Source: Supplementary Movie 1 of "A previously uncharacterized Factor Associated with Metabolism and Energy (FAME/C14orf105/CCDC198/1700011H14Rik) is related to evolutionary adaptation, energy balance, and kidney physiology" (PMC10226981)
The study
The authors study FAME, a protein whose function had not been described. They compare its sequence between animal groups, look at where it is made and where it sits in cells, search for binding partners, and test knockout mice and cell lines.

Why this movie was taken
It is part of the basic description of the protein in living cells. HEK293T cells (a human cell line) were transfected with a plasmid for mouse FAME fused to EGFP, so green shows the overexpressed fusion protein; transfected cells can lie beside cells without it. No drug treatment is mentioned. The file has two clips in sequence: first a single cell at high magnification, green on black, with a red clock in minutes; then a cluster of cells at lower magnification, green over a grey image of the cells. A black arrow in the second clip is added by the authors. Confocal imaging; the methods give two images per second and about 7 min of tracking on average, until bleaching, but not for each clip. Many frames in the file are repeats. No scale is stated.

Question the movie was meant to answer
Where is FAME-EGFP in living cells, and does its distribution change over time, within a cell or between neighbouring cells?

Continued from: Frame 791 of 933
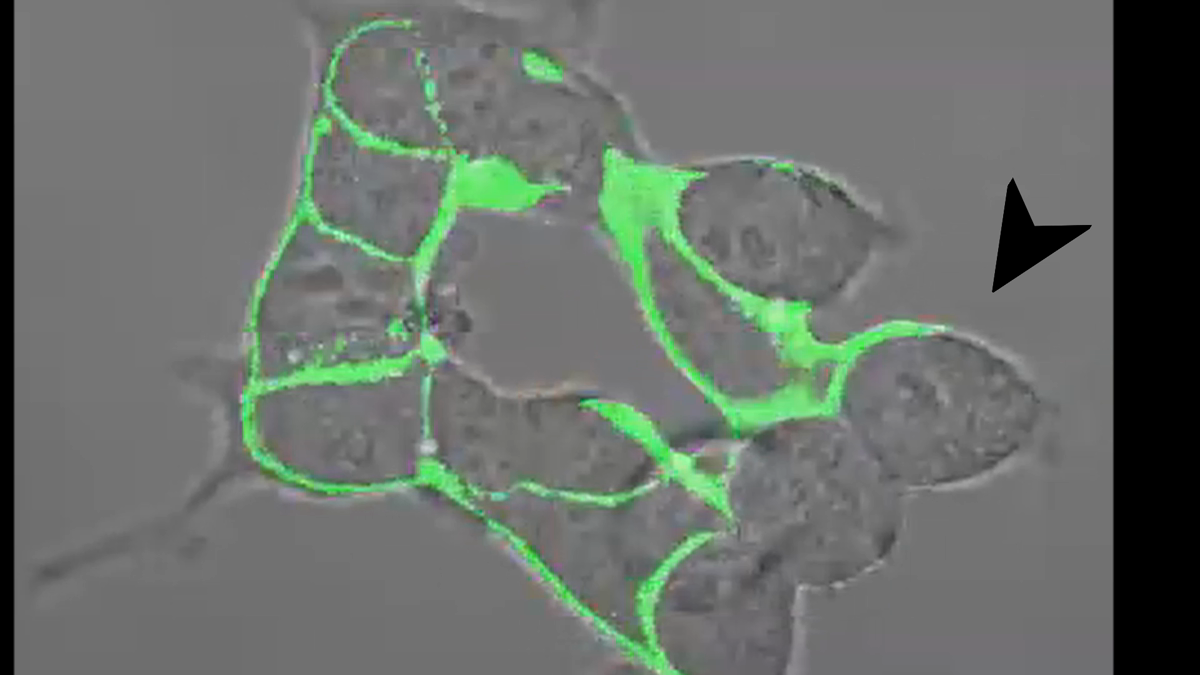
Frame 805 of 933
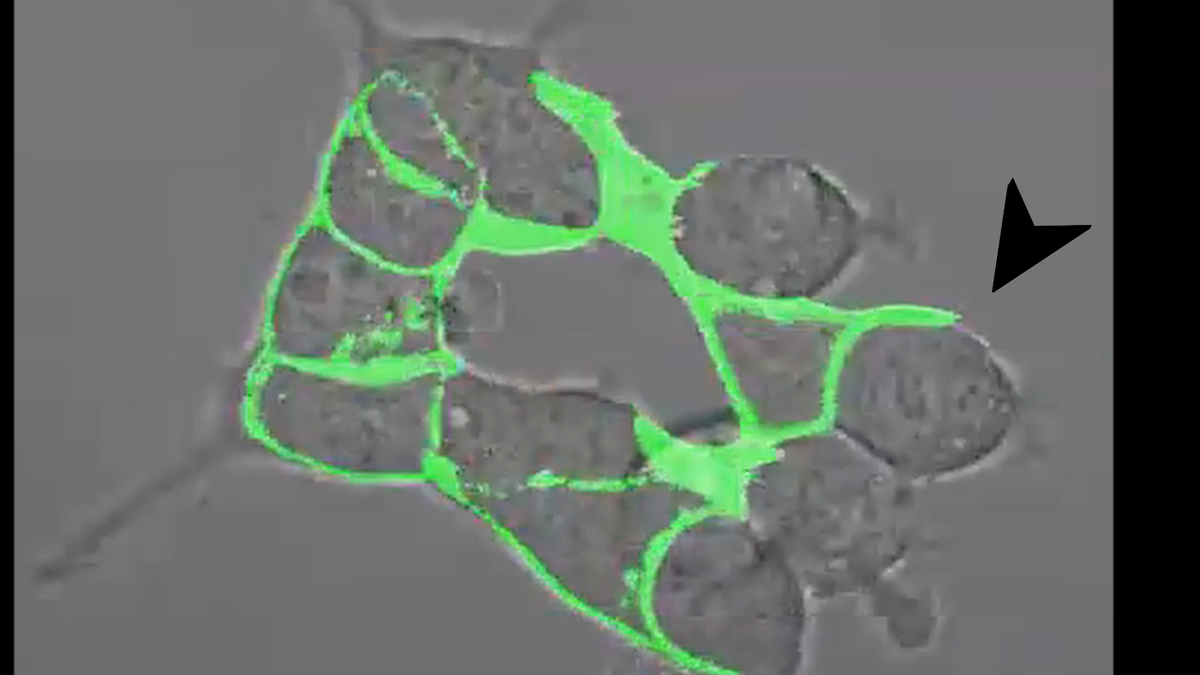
The FAME-rich cell is re-extending around its neighbours, so the separation of its lobes did not last. The two lobes above the gap are rejoined by a narrow bridge that persists, while an arm runs up the free edge of the upper cell and takes in the patch that looked isolated there. That patch was therefore probably part of a protrusion, not transferred membrane as I had suggested. Actin-driven spreading could rebuild these links, though a connection returning to the focal plane would look the same.

Near the arrow, the labelled strip straightens into a finger whose tip stands off the oval cell as that cell draws back, which also favours a protrusion. Below the gap, the tapered lobe retracts into a spiky mass at a junction, so extension and retraction run side by side. FAME-marked puncta inside the left-hand neighbour regroup into a growing oblique clump. Uptake could supply them, but their entry has not been seen, and the steady thickening of that cell's whole outline fits its own production of FAME at least as well.

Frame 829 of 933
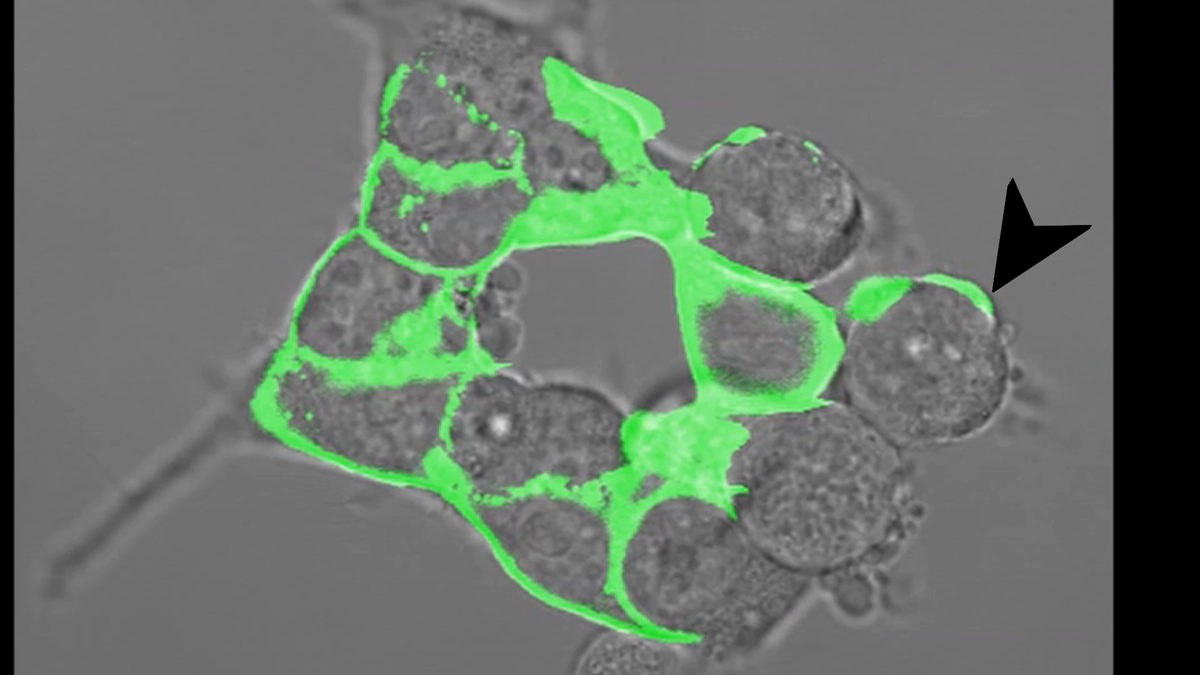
The FAME-rich cell now appears to leave labelled material on its neighbours. The finger near the arrow first lay down on the oval cell, still joined to the FAME-rich side. In the latest step that link is lost, while a thick patch and a thin crescent remain on the oval cell's rounded surface. The upper right-hand cell similarly keeps patches after a short hooked process lost its visible link. Adhesion plus retraction could tear protrusions off, or the neighbour could nibble them (trogocytosis, by which lymphocytes take GFP-tagged membrane proteins from HEK cells, PMC2806835); a strand above or below this plane is not excluded. This is the best evidence so far for transfer, but onto a surface rather than into a cell.

The left-hand neighbour's clump has merged with its labelled border, and the labelled area of the left-hand cells is now about two and a half times what it was at the start of this clip, with borders and internal label growing together. Rising expression in those cells explains this more simply than uptake. Right of the gap, the thin outline becomes a broad, soft-edged rim around a dark oval, which could be FAME-rich cytoplasm around the nucleus that lay here at the start, or a sheet wrapping a neighbour.

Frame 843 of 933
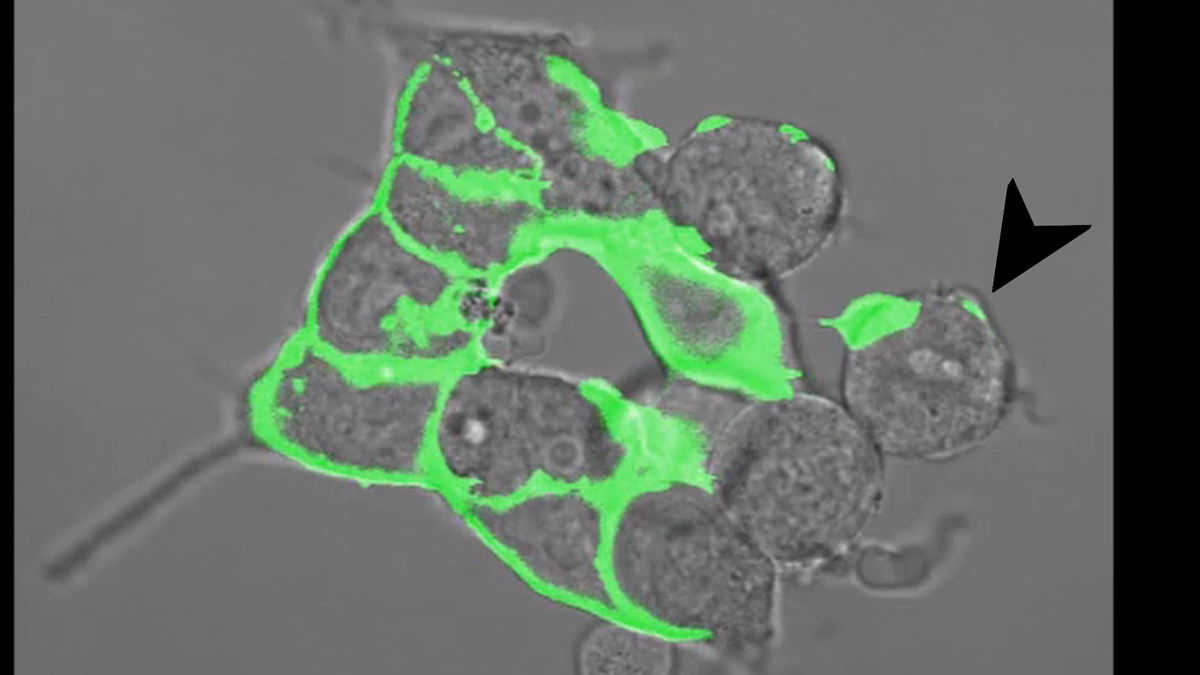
The FAME-rich cell is contracting away from several contacts, leaving label on neighbours. Right of the gap, its labelled body narrows and pulls back from the oval cell. Its link to the lower lobe thins, then parts, leaving at most a faint strand. As the rim thickens around a shrinking dark oval, FAME-rich cytoplasm around a nucleus now seems likelier than a sheet wrapping a neighbour. Actomyosin tension probably drives this rounding.

Near the arrow, medium now separates the FAME-rich body from the oval cell, yet the thick patch stays on that cell and points a tapered tip back across the space. This strengthens the case for surface transfer by adhesion and tearing, though the tip could continue as a strand out of plane. The neighbouring crescent thickens, then dwindles to a spot, so it may be moving along the surface or leaving focus. The upper cell's patch also loses its visible bridge, but that link has reformed before. Neighbours' interiors remain largely dark, so uptake is still unshown.

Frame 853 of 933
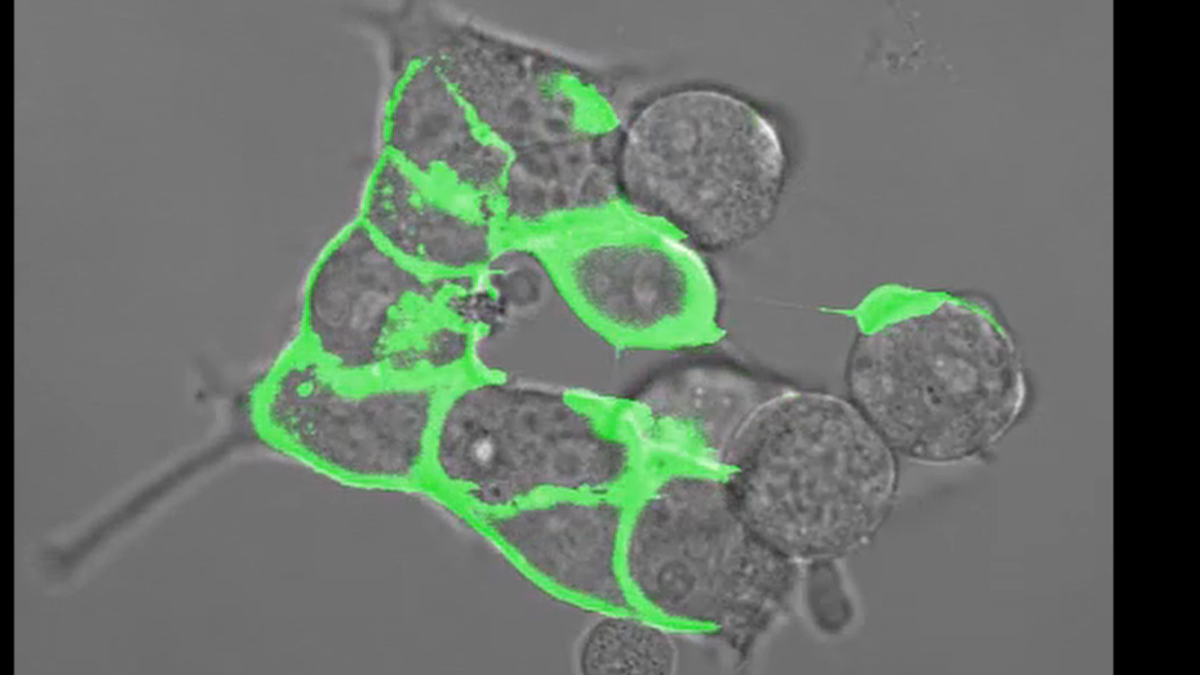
The FAME-rich cell keeps rounding and withdrawing from the oval cell, but a thin membrane tether still seems to join them. As the space widens, the patch's tip is first drawn into a labelled strand aimed at the FAME-rich cell; the strand then thins to a faint thread running most of the way across. This corrects my reading of a lost link: the patch is probably the anchored end of a protrusion stretched into a retraction fibre or nanotube-like tether, so transfer is not yet complete.

The oval cell now carries a thin labelled rim continuous with the patch, where the crescent was separate, perhaps because membrane is spreading over its surface or the focus has shifted. A nucleolus appears inside the dark oval, confirming FAME-rich cytoplasm around a nucleus. The upper right-hand cell's patches disappear as it rounds, so stable transfer there is doubtful. In an upper left neighbour, a labelled band becomes granular and spotted; this could be that cell's own FAME-bearing vesicles, uptake, or a fragmenting overlying sheet.

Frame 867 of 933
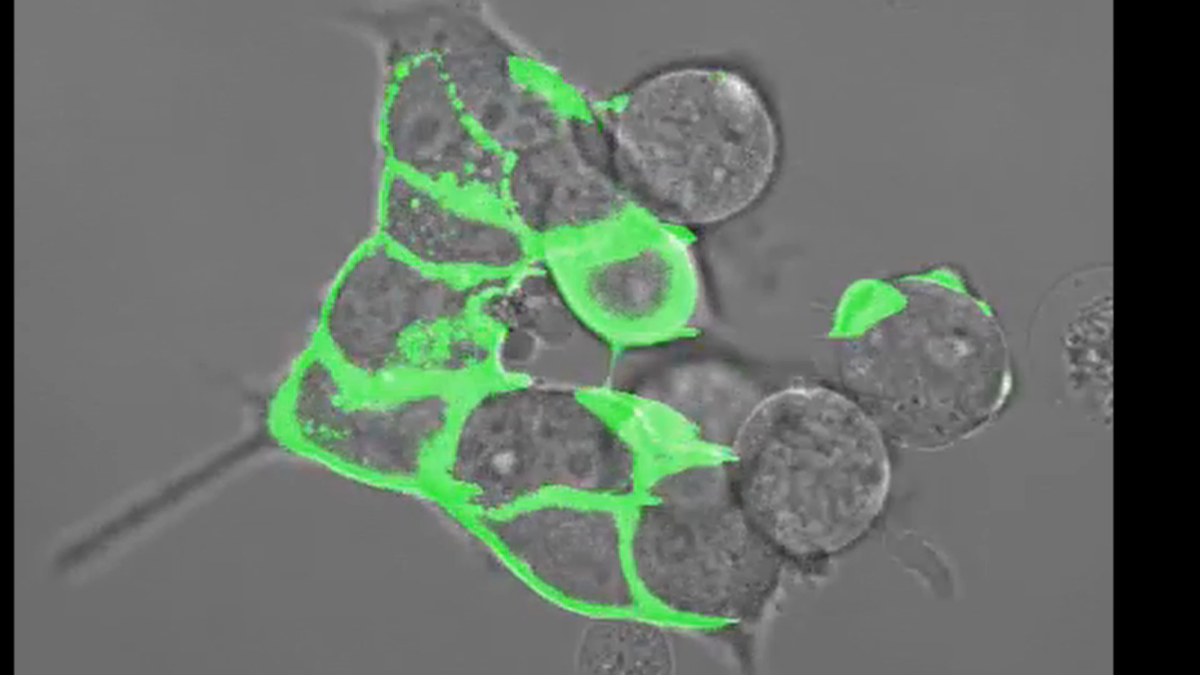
The oval cell now holds a FAME-marked patch with no visible connection to the FAME-rich cell, which strengthens the case for transfer onto its surface. The long thread disappears first, leaving a short pointed tip that shortens until the patch is compact, with a blunt foot and perhaps a few fine hairs. The tether probably snapped and recoiled, though it could have left the focal plane. Separate labelled caps appear on the oval cell's far side and then shift, so remnants may be sliding with its cortex, or the cell may be rolling. Its interior stays dark: uptake is still not shown.

The FAME-rich cell rounds further, yet its faint strand to the lower lobe becomes a clear, taut bridge that persists. Either the membrane thickened or the bridge moved into focus, so disappearance alone is weak proof of breakage. A small labelled process also reaches the upper right-hand cell again. In the left-hand neighbours, label grows more granular, fitting either vesicles or a fragmenting overlying sheet.

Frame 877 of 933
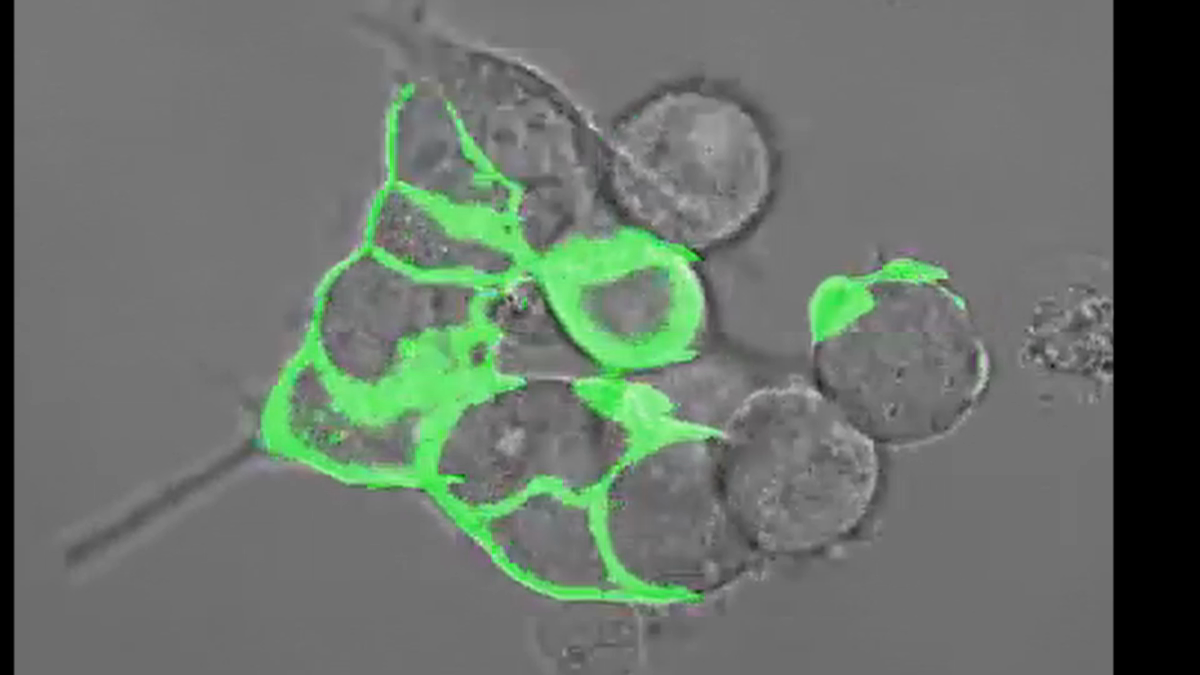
The cluster is drawing together, so the FAME-rich cell comes back toward its lower lobe instead of separating further. Their strand fades first, leaving a short stub; then the cell body moves down until it almost touches the lobe and the gap narrows. Meanwhile the lower cells move upward and lose their trailing process. Detachment from the dish under actomyosin tension could pull the cells together, perhaps helped by the shortening bridge.

The oval cell keeps its FAME-marked patch with no visible link back, and the patch joins the neighbouring cap as a continuous crescent. Surface transfer thus remains the best reading, with the material probably spreading or sliding along the cortex, while the cell's interior stays dark.

In the left-hand neighbours, label beside a nucleus becomes a broad continuous area. Its grains and a beaded border also look smoother, but compression softens fine detail here, so that smoothing cannot separate vesicles from an overlying sheet. The broadening itself fits FAME accumulating in those cells' cytoplasm, though a sheet is still possible. The upper cell's patch spreads and then vanishes; it may have been drawn back or left the focal plane.

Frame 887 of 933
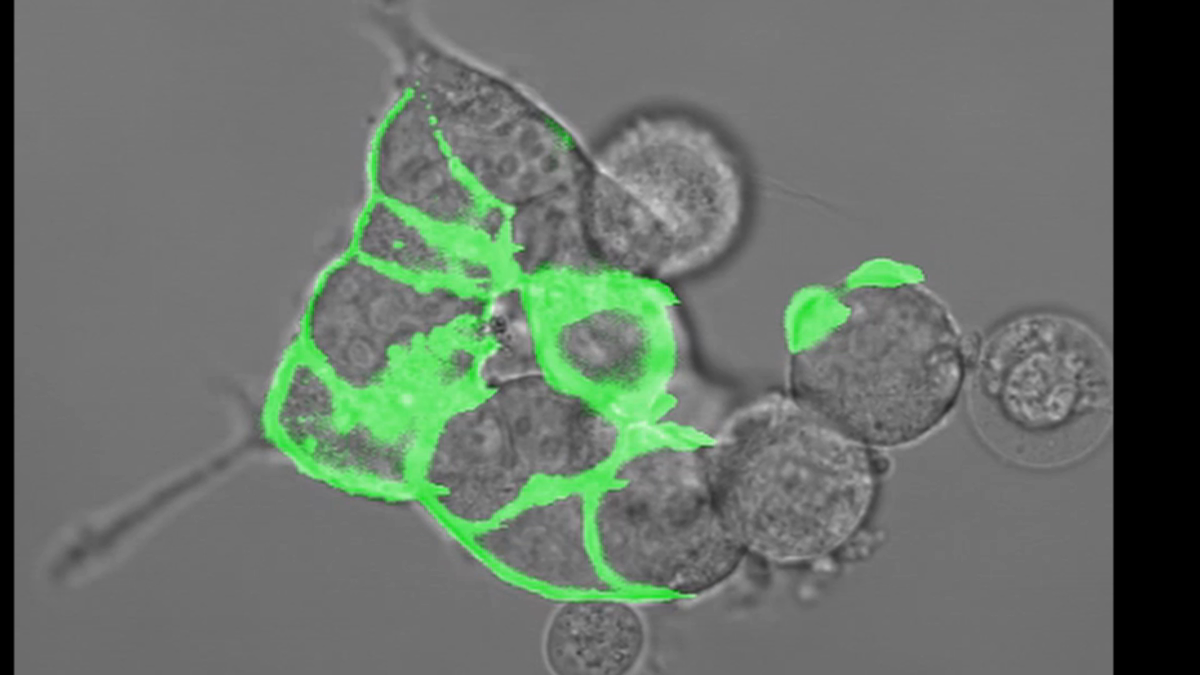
The FAME-rich cell rejoins its lower lobe, and the gap beside them shrinks to a small pocket. Contact is still incomplete at first. The cell body then meets the lobe along a broad junction and becomes more angular, its nucleus still dark. Continued contraction of the cluster probably pressed them together, with renewed adhesion or spreading holding them. Whether their cytoplasm is continuous or two membranes merely touch cannot be resolved.

The oval cell shifts toward the cluster, keeping its FAME-marked material with no visible link back. The crescent has separated into two compact caps, so my suggestion that the material was spreading into one sheet is weakened: the caps may be distinct remnants that slide, or a joined sheet cut differently by the focal plane. Surface transfer still fits best, and the cell's interior stays dark.

In the left-hand neighbours, label looks grainier, with a few isolated dots, but the image is also sharper, so this does not establish uptake. A faint spot returns on the upper cell's free edge, consistent with label passing through focus.

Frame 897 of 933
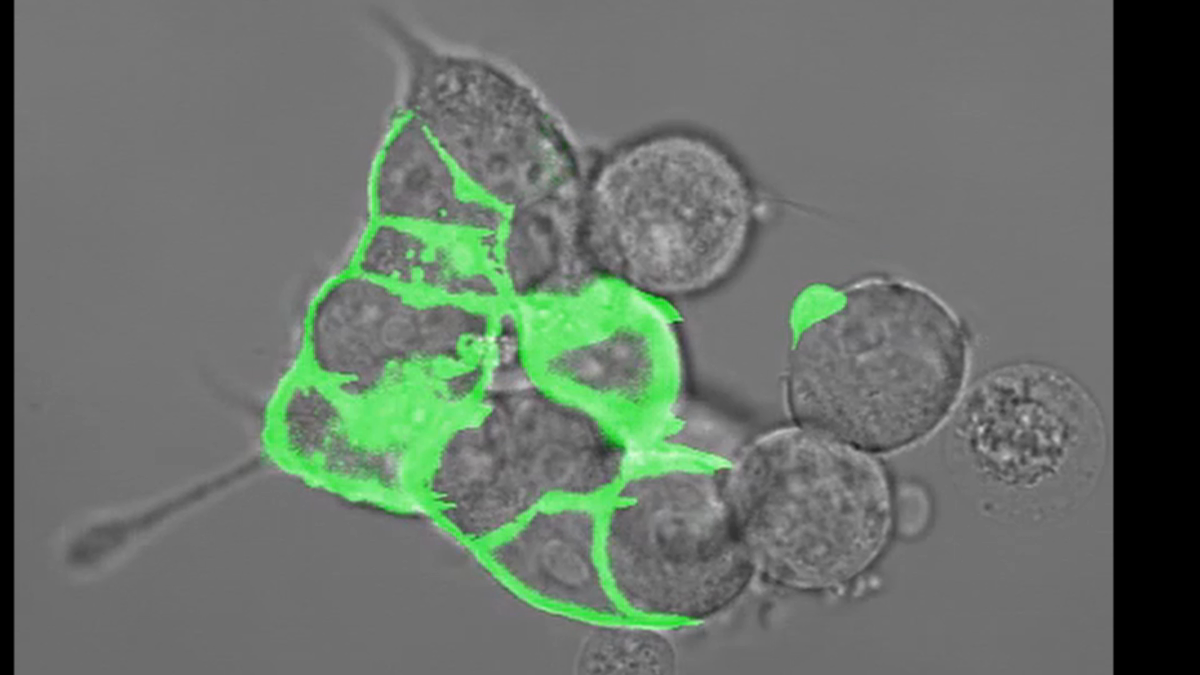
The oval cell still carries FAME-marked material with no visible link to the FAME-rich cell, but less of it remains in view. Its two caps first join across their gap, then the outer one disappears, leaving one patch with a pointed tail. The remaining patch is no larger, so simple merging does not explain the loss; the cap may have slid out of the focal plane or been shed. The brief joining weakens my idea of two distinct remnants. Surface transfer remains the best reading, without visible uptake.

In the small upper left neighbour, the labelled band resolves into rounded dots of several sizes, resembling the first cell's puncta, and similar dots appear briefly in the lower left cell. The image is equally sharp throughout this interval, so a field-wide loss of detail does not produce them, although dots can still cross the plane. FAME-bearing vesicles are the likely identity. With label spread through these cells' cytoplasm and along their borders, their own expression is a simpler source than uptake.

The FAME-rich cell keeps its lower junction while its nucleus becomes more triangular, probably squeezed as the cluster packs together. A labelled line now borders the remaining pocket, and a spike reaches further along the lower neighbour, so protrusion continues despite the compaction.

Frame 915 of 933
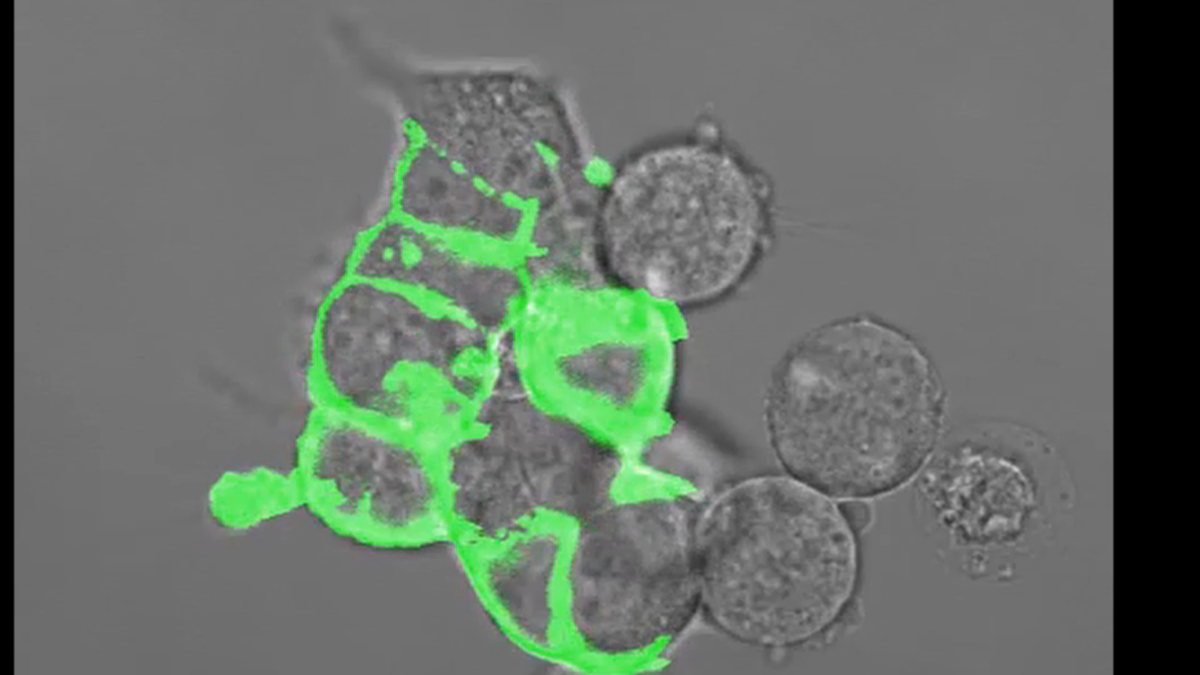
A left-hand cell withdraws its long trailing process, and the shortened process now carries strong FAME-EGFP. It is dark at first, then thins and beads; label next appears in its end bulb and in a bead near its base, before the whole collapses into a thick labelled stub. Since the tip lights up while the middle is still dark, steady flow out from the cell body is unlikely. Retraction probably concentrated weak label already present, or lifted it into focus. This cell may therefore express FAME itself, a simpler source for its label than transfer. Its label also clears to a rim around a dark interior, as membrane or peripheral cytoplasm would give.

The oval cell's patch shrinks to a sliver, then stays out of view, without visible uptake. It may have been shed or rotated out of focus, so lasting transfer is not shown. Between the upper cell and its round neighbour, granular label gives way to a compact round body, a possible bleb or vesicle whose entry into either cell is not seen.

